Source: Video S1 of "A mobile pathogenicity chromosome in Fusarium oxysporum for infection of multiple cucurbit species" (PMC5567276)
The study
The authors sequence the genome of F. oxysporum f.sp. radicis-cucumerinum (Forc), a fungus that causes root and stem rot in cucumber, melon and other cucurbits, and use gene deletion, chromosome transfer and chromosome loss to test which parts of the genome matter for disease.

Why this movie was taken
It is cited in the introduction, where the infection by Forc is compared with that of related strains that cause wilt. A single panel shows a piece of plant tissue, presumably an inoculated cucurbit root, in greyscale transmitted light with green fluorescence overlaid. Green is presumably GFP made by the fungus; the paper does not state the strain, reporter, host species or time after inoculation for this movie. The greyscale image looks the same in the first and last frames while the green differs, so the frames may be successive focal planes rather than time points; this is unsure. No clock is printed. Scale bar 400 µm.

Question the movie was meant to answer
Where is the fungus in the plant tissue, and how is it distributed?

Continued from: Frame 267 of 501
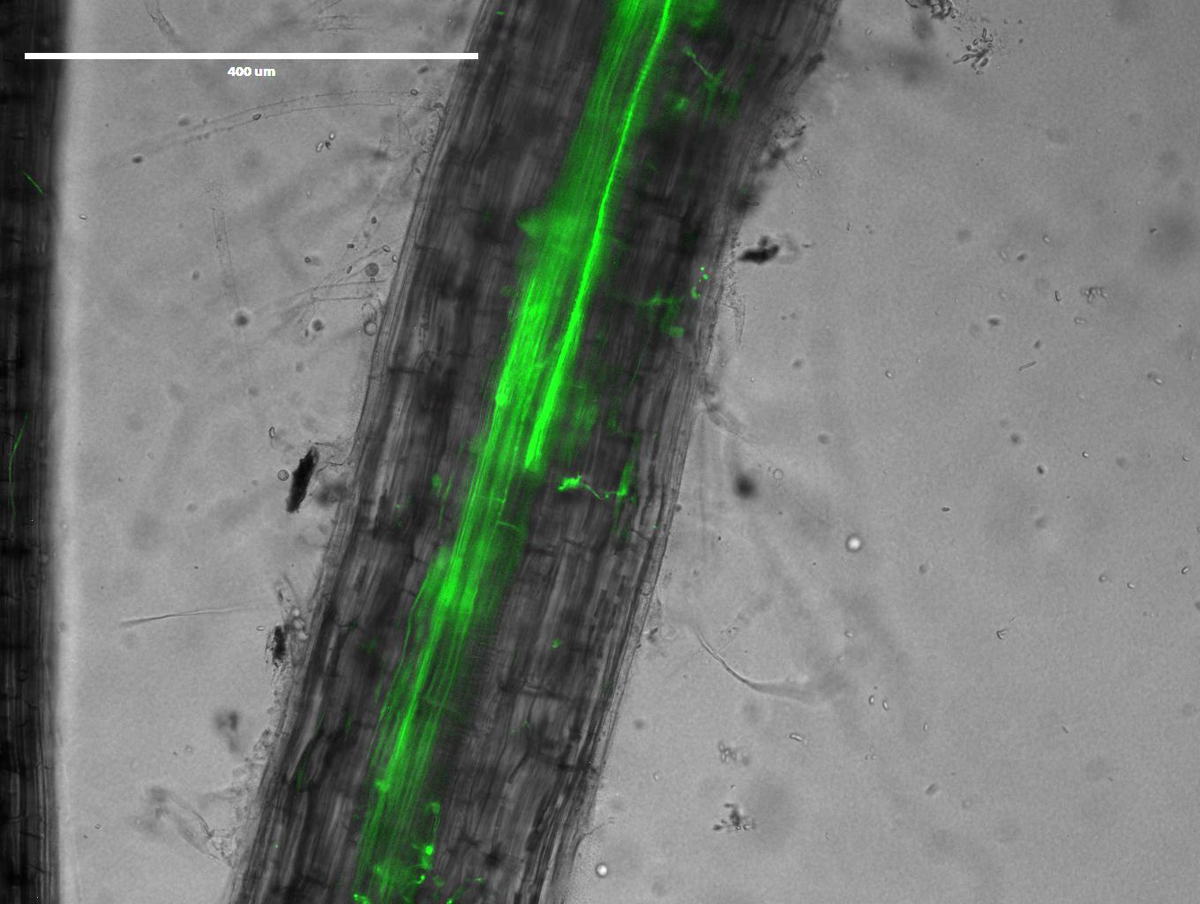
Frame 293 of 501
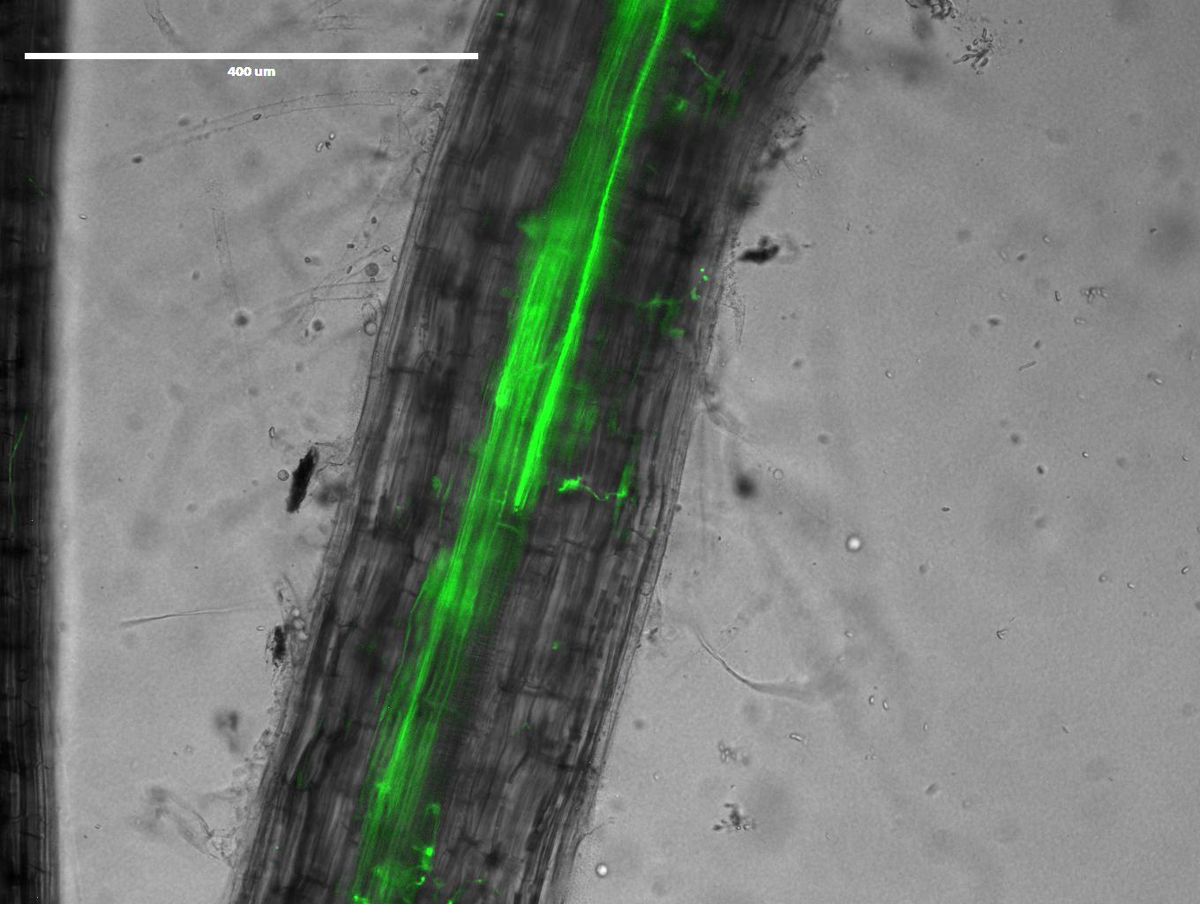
The fungal column in the xylem grows about 35–40 µm farther along the same vessel file in 26 frames, close to the earlier pace. Its end is now less blunt, narrowing to a fine line with a small bright spot at its limit. Some of the width near the front may therefore be several hyphae ending at different points, with one reaching farthest, or a single hypha edging into a narrower part of the vessel. The end now lies just short of the short curved thread crossing the stele, possibly a side connection to a neighbouring file.

On the opposite flank, the other front continues toward the far end of the root by about 30 µm, so the colony is still spreading both ways.

Well behind the column's end, the older part appears thinner, and one short thread in the separate tissue piece almost disappears while a longer one holds its place. A slow drift in depth would do this; hyphae withdrawing cytoplasm in both pieces is less likely. Such drift is small beside the movement of the fronts. The cortical hyphae hold their positions, so the new fungus is again in the stele.

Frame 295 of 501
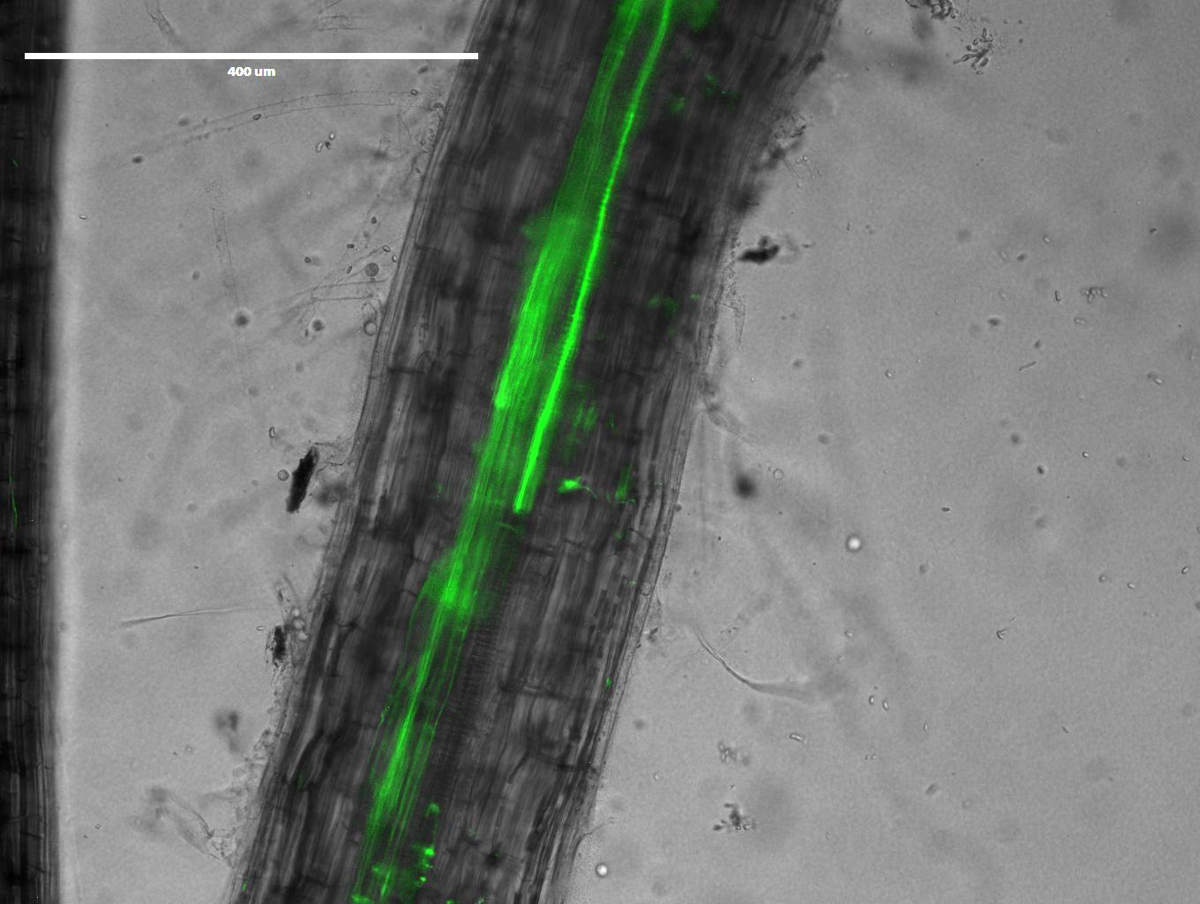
The fungus in the xylem passes an abrupt change of focus almost unmoved, which identifies its end as a real growing front. In a single frame, recorded signal drops by about a third and another depth of the colony comes into view: crooked cortical hyphae lose their fine parts, the oblique thread between the column and the main stele bundle disappears, and the column's margins become more crisply serrated.

A slanting hypha in the separate tissue piece shows what such a step does. Its sharp stretch shifts by more than 50 µm along its length. The column's front moves only about 5 µm and then keeps its usual line, and the front on the opposite flank hardly moves at all. Neither can be the place where a slanting strand is cut by the focal plane, so the steady lengthening seen before this is best explained by hyphal growth.

Ahead of the column, in line with it, the root shows fine cross-banding with little signal. These are probably the wall thickenings of the same vessel, still unfilled; the matching serrations behind the front suggest that fungus fills the lumen between such bands.

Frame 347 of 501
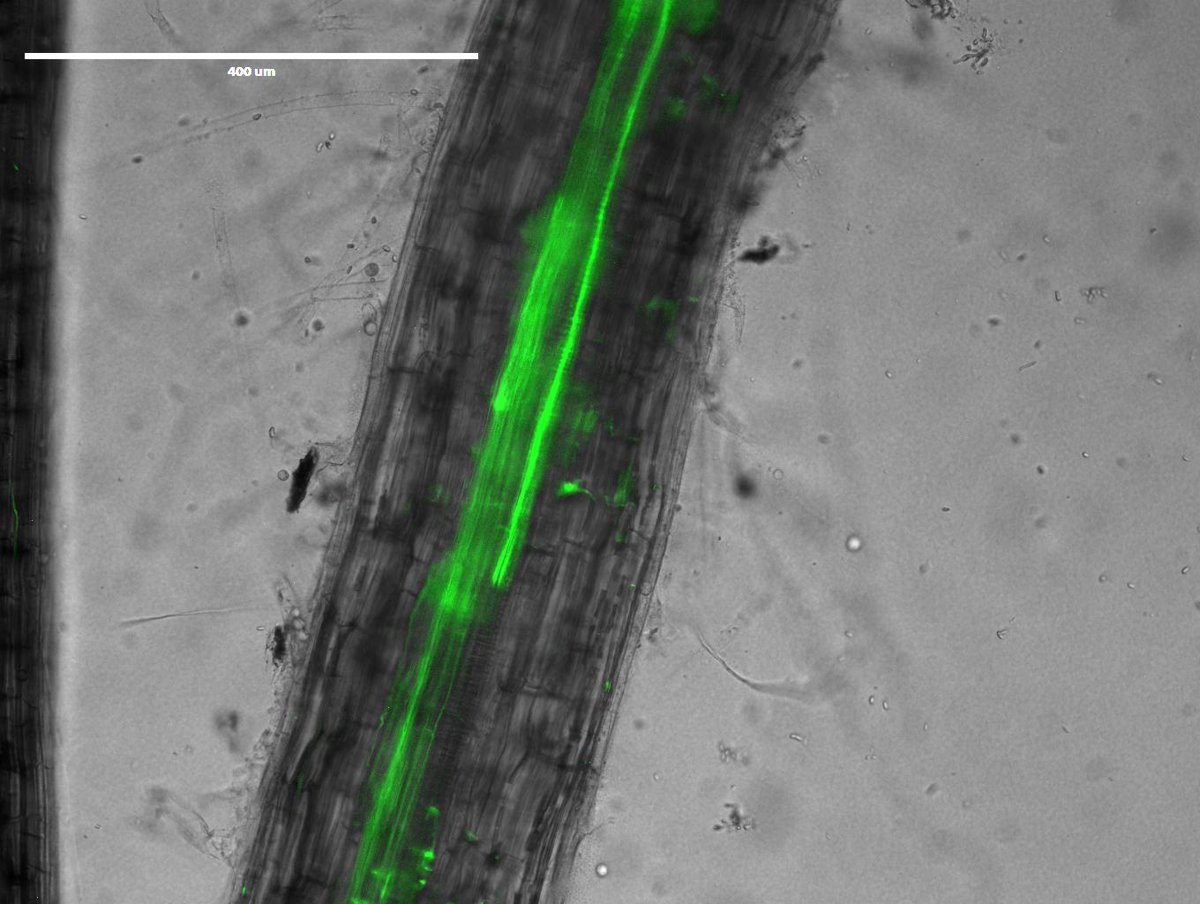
The presumed GFP-expressing fungus occupies another 65 µm or so of the same vessel file, and its front keeps a nearly even pace of about 1.3 µm per frame. It passes the short curved thread without turning or branching and enters the cross-banded stretch that looked unfilled before, which supports a continuous xylem vessel as its path. Pale bands flank the bright core of the column like a ladder, as ring or spiral thickenings of a vessel wall would.

The end is now forked into two closely parallel prongs. Two hyphae side by side would explain this and strengthen the packed-vessel reading, although two independent tips would have to stay level. The prongs could also be fungus lining opposite sides of one vessel.

On the opposite flank of the stele, the other front moves about 45 µm toward the far end of the root, and the strand farther down also lengthens. The cortical hyphae hold nearly still while all this happens, which fits growth and not a general focal shift. The added length lies in the stele, and cortical colonisation remains sparse.

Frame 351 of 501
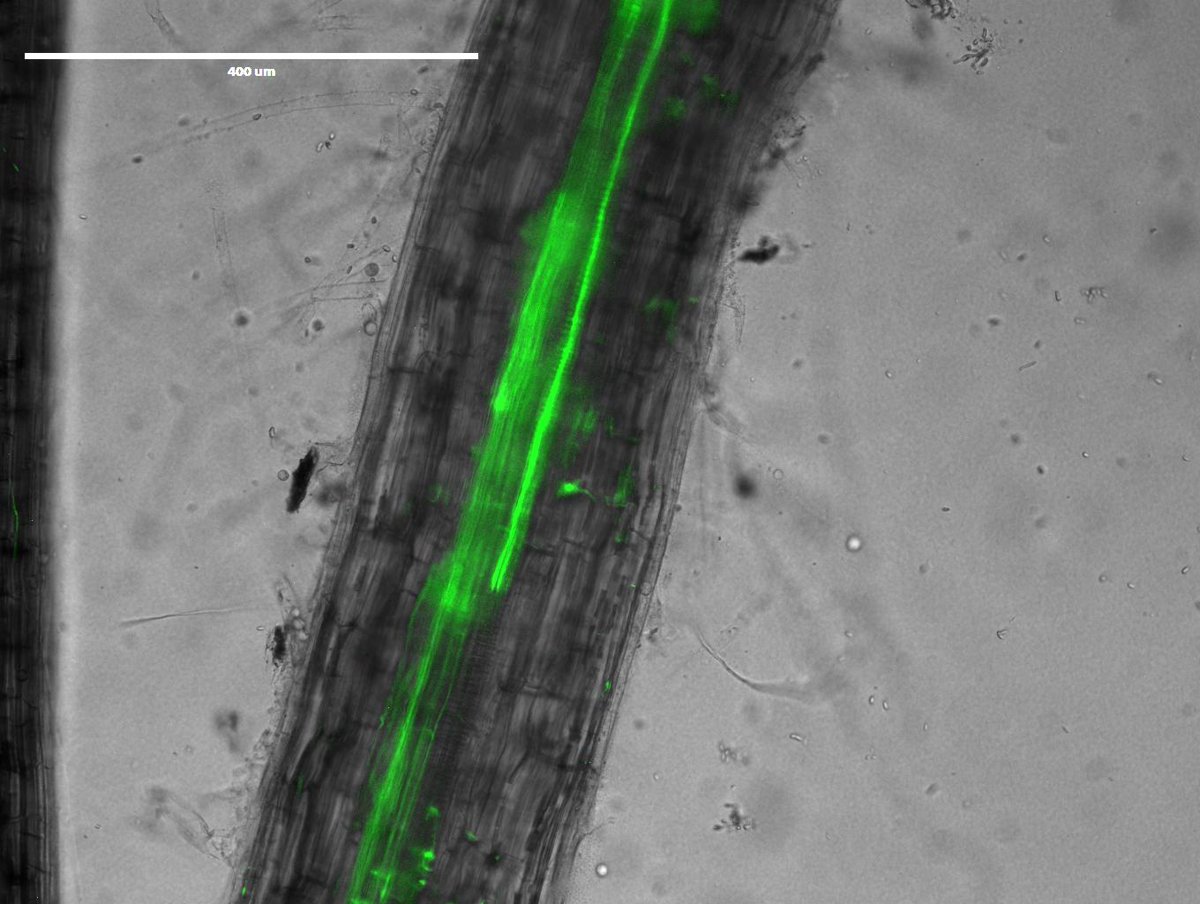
The fungus in the xylem changes little here: the front of its column lies only about 5 µm farther along the same vessel file after four frames, consistent with the earlier pace. Its two prongs persist in every frame and stay nearly level, so the fork is a real feature of this part of the column rather than flicker. Two hyphae growing independently could separate as one tip outpaced the other, but this interval is too short to test that, and fungus lining both sides of one vessel would look the same.

Fine lengthwise threads in the main stele bundle become slightly crisper, and a faint spot appears in the separate tissue piece. Such small, scattered changes fit a slight change in depth better than new growth. The cortical hyphae, including the bright swelling with a thin tail beside the stele, stay in place, so the distribution still favours the stele, with sparse fungus in the cortex.

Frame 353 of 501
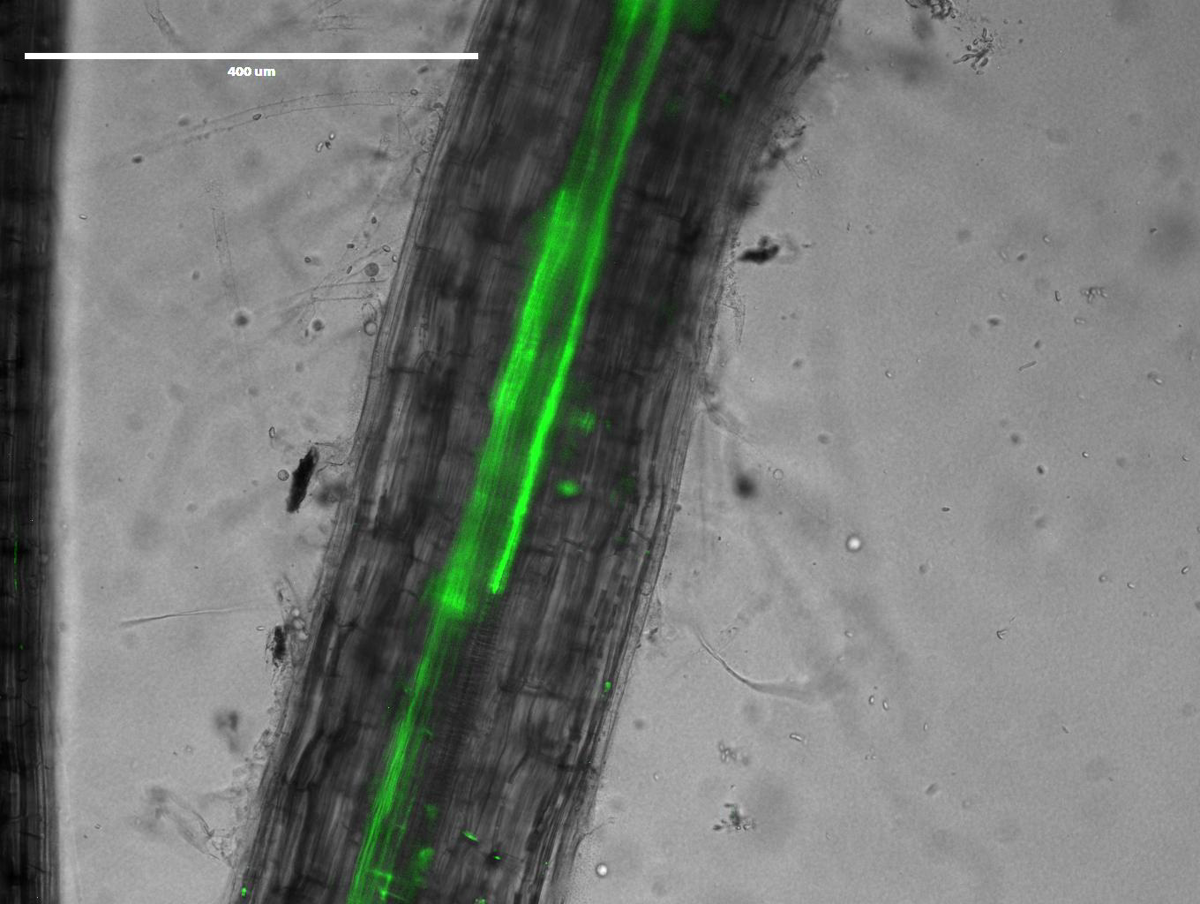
The fungus probably did not change in this step; a different depth of the same colony has come into view, and recorded signal drops with it. In a single frame, many of the crooked cortical hyphae vanish, the swelling beside the stele loses its thin tail and softens to an oval, and the older part of the vessel column loses its serrated margins. The next frame looks much the same. Simultaneous withdrawal of cytoplasm from separate hyphae would be far less likely.

The cortical hyphae therefore lie mostly at another depth from the xylem fungus now in focus, so any one plane can undercount cortical colonisation.

The column's front stays within about 2 µm of its previous place, and so does the front on the opposite flank, while the sharp stretch of the slanting hypha in the separate tissue piece jumps by more than 30 µm. As at frame 295, this shows that both fronts are real fungal ends and that their steady advance is growth. The two prongs now appear as one pointed end, so my fork depends on depth: paired hyphae or fungus lining the vessel wall could both look this way.

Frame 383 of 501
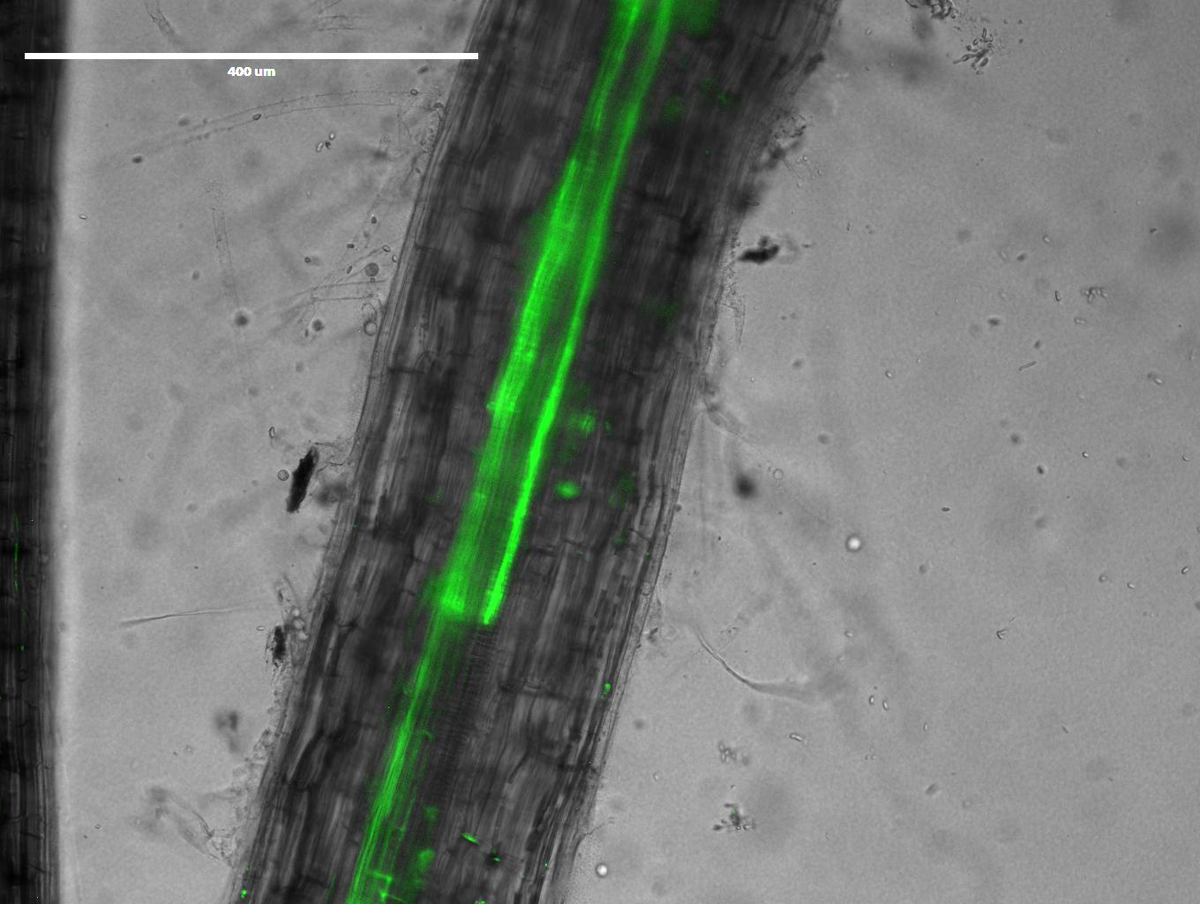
The fungus occupies about 30 µm more of the cross-banded vessel file, at a steady but slightly slower pace of roughly 1 µm per frame. Its front changes from pointed to blunt and stays within the file as it passes an abrupt, nearly fixed brightness step in the neighbouring strand. That step could mark the end of a vessel element.

On the opposite flank of the stele, the other front also advances about 30 µm, but toward the other end of the root. The two fronts move at similar speeds in opposite directions, so hyphae are extending both ways along the xylem and the spread is not simply carried one way by sap flow.

Faint cortical patches return slightly as recorded signal recovers, while the oval swelling stays put. Sparse cortical fungus remains outside the heavily occupied stele.

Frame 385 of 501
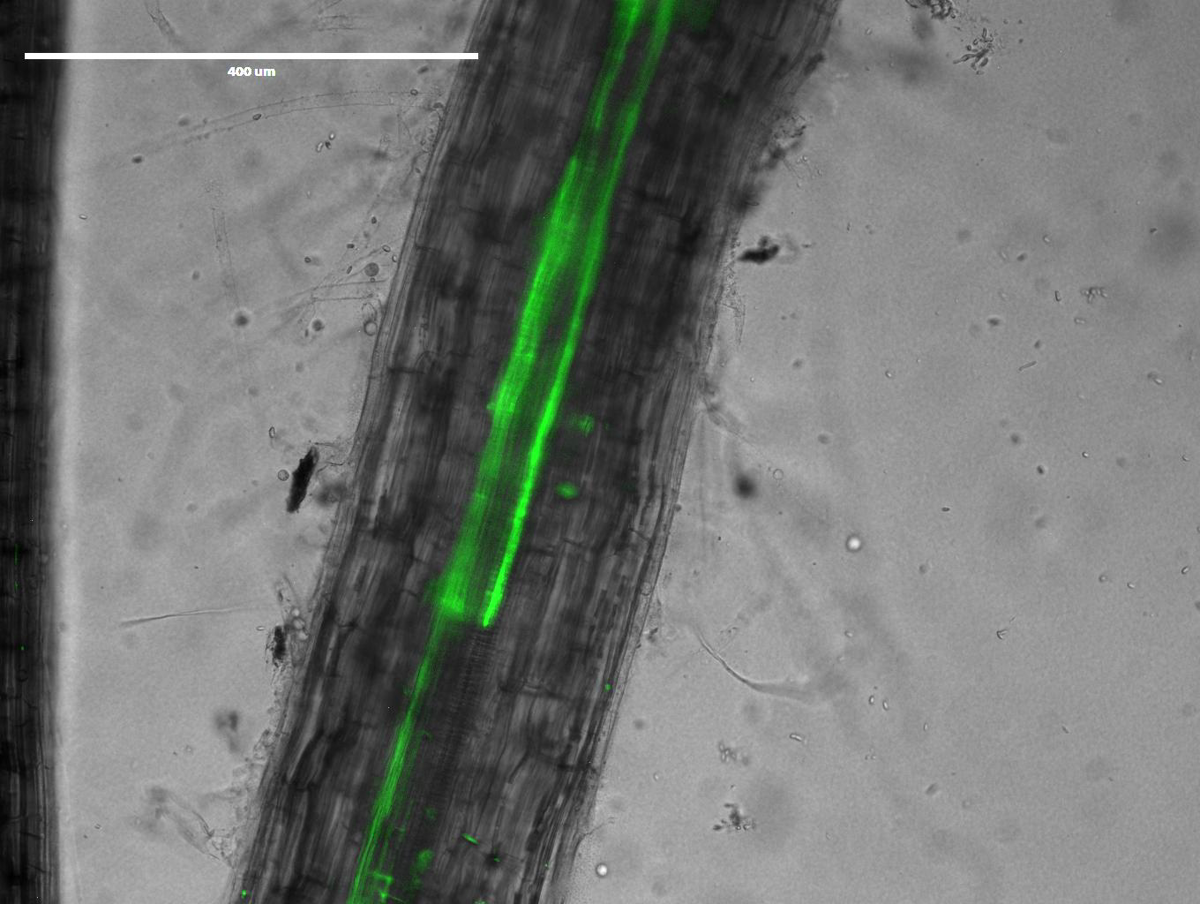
The fungus probably did not change in this step: the whole colony becomes dimmer in the last frame, while the hyphae that remain visible keep their positions and shapes. The faintest cortical patches and the thread in the separate tissue piece almost vanish, the oval swelling dims in place, and the diffuse glow around the stele shrinks. Hyphae in two tissue pieces would not be expected to lose cytoplasm together. With little new structure coming into view, a drop in recorded signal explains this better than the depth jumps I inferred at frames 295 and 353, though a small focal change could contribute.

The column's front shifts by only a few µm, near its earlier pace, so it is not an edge set by signal strength. The abrupt step in the neighbouring strand also stays put.

The surviving signal confirms that the stele holds the densest fungus, but sparse cortical hyphae sit near the detection limit and are easily undercounted.

